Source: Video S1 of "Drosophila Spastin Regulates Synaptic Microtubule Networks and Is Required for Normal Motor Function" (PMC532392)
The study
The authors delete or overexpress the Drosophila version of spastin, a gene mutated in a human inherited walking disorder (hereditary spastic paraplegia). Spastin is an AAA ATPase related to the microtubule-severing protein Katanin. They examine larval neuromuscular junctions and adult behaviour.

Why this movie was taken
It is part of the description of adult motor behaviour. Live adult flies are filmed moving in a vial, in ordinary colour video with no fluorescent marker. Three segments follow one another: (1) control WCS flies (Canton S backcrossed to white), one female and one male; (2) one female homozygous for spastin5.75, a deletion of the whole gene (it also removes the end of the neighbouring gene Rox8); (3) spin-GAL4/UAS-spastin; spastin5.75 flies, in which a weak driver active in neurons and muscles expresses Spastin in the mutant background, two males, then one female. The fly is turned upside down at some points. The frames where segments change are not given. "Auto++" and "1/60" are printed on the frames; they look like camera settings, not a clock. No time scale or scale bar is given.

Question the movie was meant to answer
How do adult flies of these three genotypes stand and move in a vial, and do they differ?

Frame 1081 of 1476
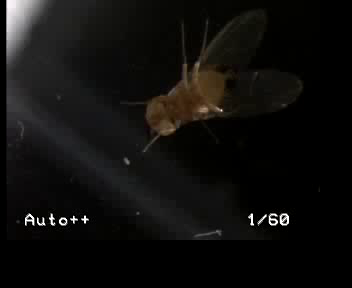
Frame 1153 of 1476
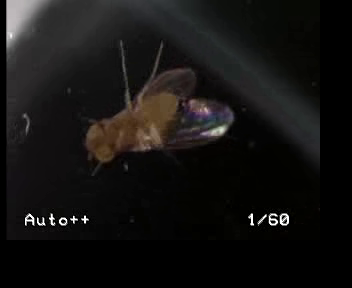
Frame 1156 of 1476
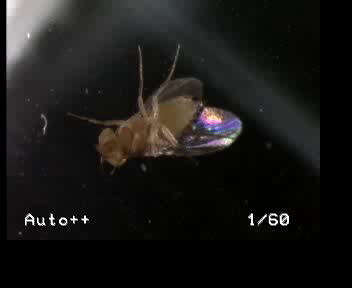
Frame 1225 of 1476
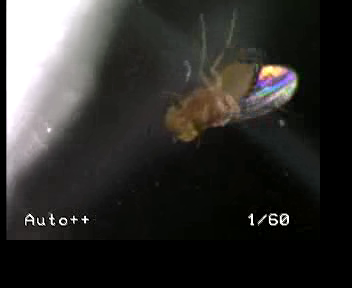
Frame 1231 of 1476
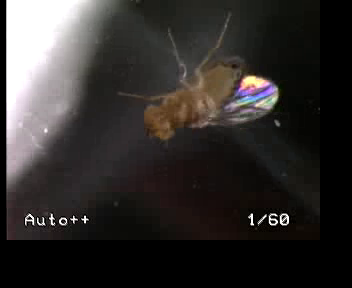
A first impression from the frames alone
The rescue female keeps her wings parted for the whole shot, while the null female's wings stay folded. Seen: both wings are clearly apart at 1081 and remain separately visible through several headings (1137, 1231, 1347, 1474). The null female's wings lie over her abdomen at 379 to 463, and the control's are flat and folded at 169. No wing beat is resolved. Known: small direct muscles at the wing hinge set resting wing position, and held-out wings can also signal neuromuscular or developmental faults. Inference: Spastin supplied by spin-GAL4 may restore drive to wing-position muscles without restoring flight power. Alternatively, off-target expression may disturb wing folding, so this could be a gain-of-function effect and not a rescue.

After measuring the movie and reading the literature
One partly rescued fly holds wings apart
In the last shot one female fly with the spastin gene partly restored holds her wings apart, but the two restored males in the same film do not clearly do so in the frames where both can be seen, so the film does not show an effect of the gene on resting wing position.

Parted wings are seen in one of three rescue flies, and a genotype effect is not shown. The tests that would be needed, many females and flies with each transgene alone, cannot be run here, and the one test available inside the movie came out against the claim.

That test is the two males that open the rescue segment. At frames 859 to 868 both are in view from below, as the female is later, and in both the wings overlap into one broad outline. Measured tip separation at 850 and 886, possibly the same male, is 0.35 and 0.28 of body length, near the null female's 0.22 to 0.30. A male at 1018 to 1078 shows a dim fan that stayed unresolved after averaging, so males are not cleared for every frame.

The last fly, announced as the rescue female, does hold her wings apart. At 1081 to 1117 two blades are plain, with tips 0.77 to 0.90 of body length apart, and other measured frames give 0.45 to 0.61. Around 1162 to 1180 the gap is narrowest, roughly 0.3 to 0.4, overlapping the males, yet a wing still shows on each side of the abdomen. Two wings are visible again at 1276, 1345 and 1462, while in several late frames only one is clear, so continuity through the whole shot is partly inferred. Body roll and real wing closing cannot be separated in one view. The null female was scored from above, and was too faint to score when upside down. The control rests with wings folded.

The authors partly cover this. Their legend says the null shows no wing movement, and that this female, less fully rescued than the males, exhibits wing movement. A text search found no description of resting wing position, and the adult-behaviour figures do not plot it. They warn that genetic background made rescue hard to judge.

Held-out wings with poor flight are a known fly defect. In lms mutants they stand at about 45 degrees in some flies only, with normal-looking hinge muscles. What is left as new is one female with this posture. My inference is incomplete folding in one weak, partly rescued animal. Restored hinge-muscle drive is less likely, because the males and the control do not clearly part their wings. Harm from extra Spastin is possible, since strong muscle expression destroys microtubules, and so is background or injury. A female-only effect is not excluded. Cause is untested.

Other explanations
(1) Restored drive to wing-hinge muscles (first reader's main reading), about 15%. For: no wing movement in the null, wing movement in this female; larval transmission is rescued. Against: 0 of 2 males, described as better rescued, are clearly parted, and the control rests with wings folded. (2) Gain of function from Spastin in muscle or neurons, about 10%. For: strong muscle expression erases microtubules and detaches embryonic muscles; excess neuronal Spastin gives the opposite bouton phenotype. Against: other drivers and stages; 0 of 2 same-genotype males are clearly parted; no overexpression-only fly. (3) Genetic background, age, or damage from weak eclosion or handling, about 17%. For: the paper says background made rescue hard to judge. Against: the wings look fully expanded; nothing direct. (4) Viewing angle alone, about 3%: the well-separated blades at 1081-1117 cannot be folded wings, though angle explains part of the later change.

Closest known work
Nearest for spastin: PMC532392 (opened), the same flies; wing movement in the rescue female and none in the null, resting posture not described. Nearest for the posture: PMC3002276 (opened in passages), lms mutants hold wings out at about 45 degrees with incomplete penetrance, poor flight and normal-looking direct flight muscles; different gene, many flies scored. Left as new: only that one spin-GAL4/UAS-spastin; spastin5.75 female held her wings apart. PMC4107329 (opened in passages): nulls neither fly nor jump, some cold-treated ones do; matched passages do not mention wing posture. PMC7499821 (opened): no match for wing, flight or posture. PMC12469124 (opened in passages): review, no held-out wings for spastin in the passages read. PMC10183093 (tilt; not opened, search opening only): wings held out wide, different gene.

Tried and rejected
Automatic wing outlining was not attempted: wings are transparent, change from dark to iridescent with angle and are blocky from compression. Averaging 1018-1036, 1051-1060 and 1069-1078 did not resolve the male's two wing tips. The upside-down null at 640-775 was too faint to score from the female's viewing side. The change from 1129 to 1132 looked like a wing closing, but the body rolls at the same time, so it is not counted as wing movement. My first statement that the gap nearly closes at 1162-1180 was too strong; enlarged frames still show a wing on each side of the abdomen. Literature searches found no spastin wing-posture report.

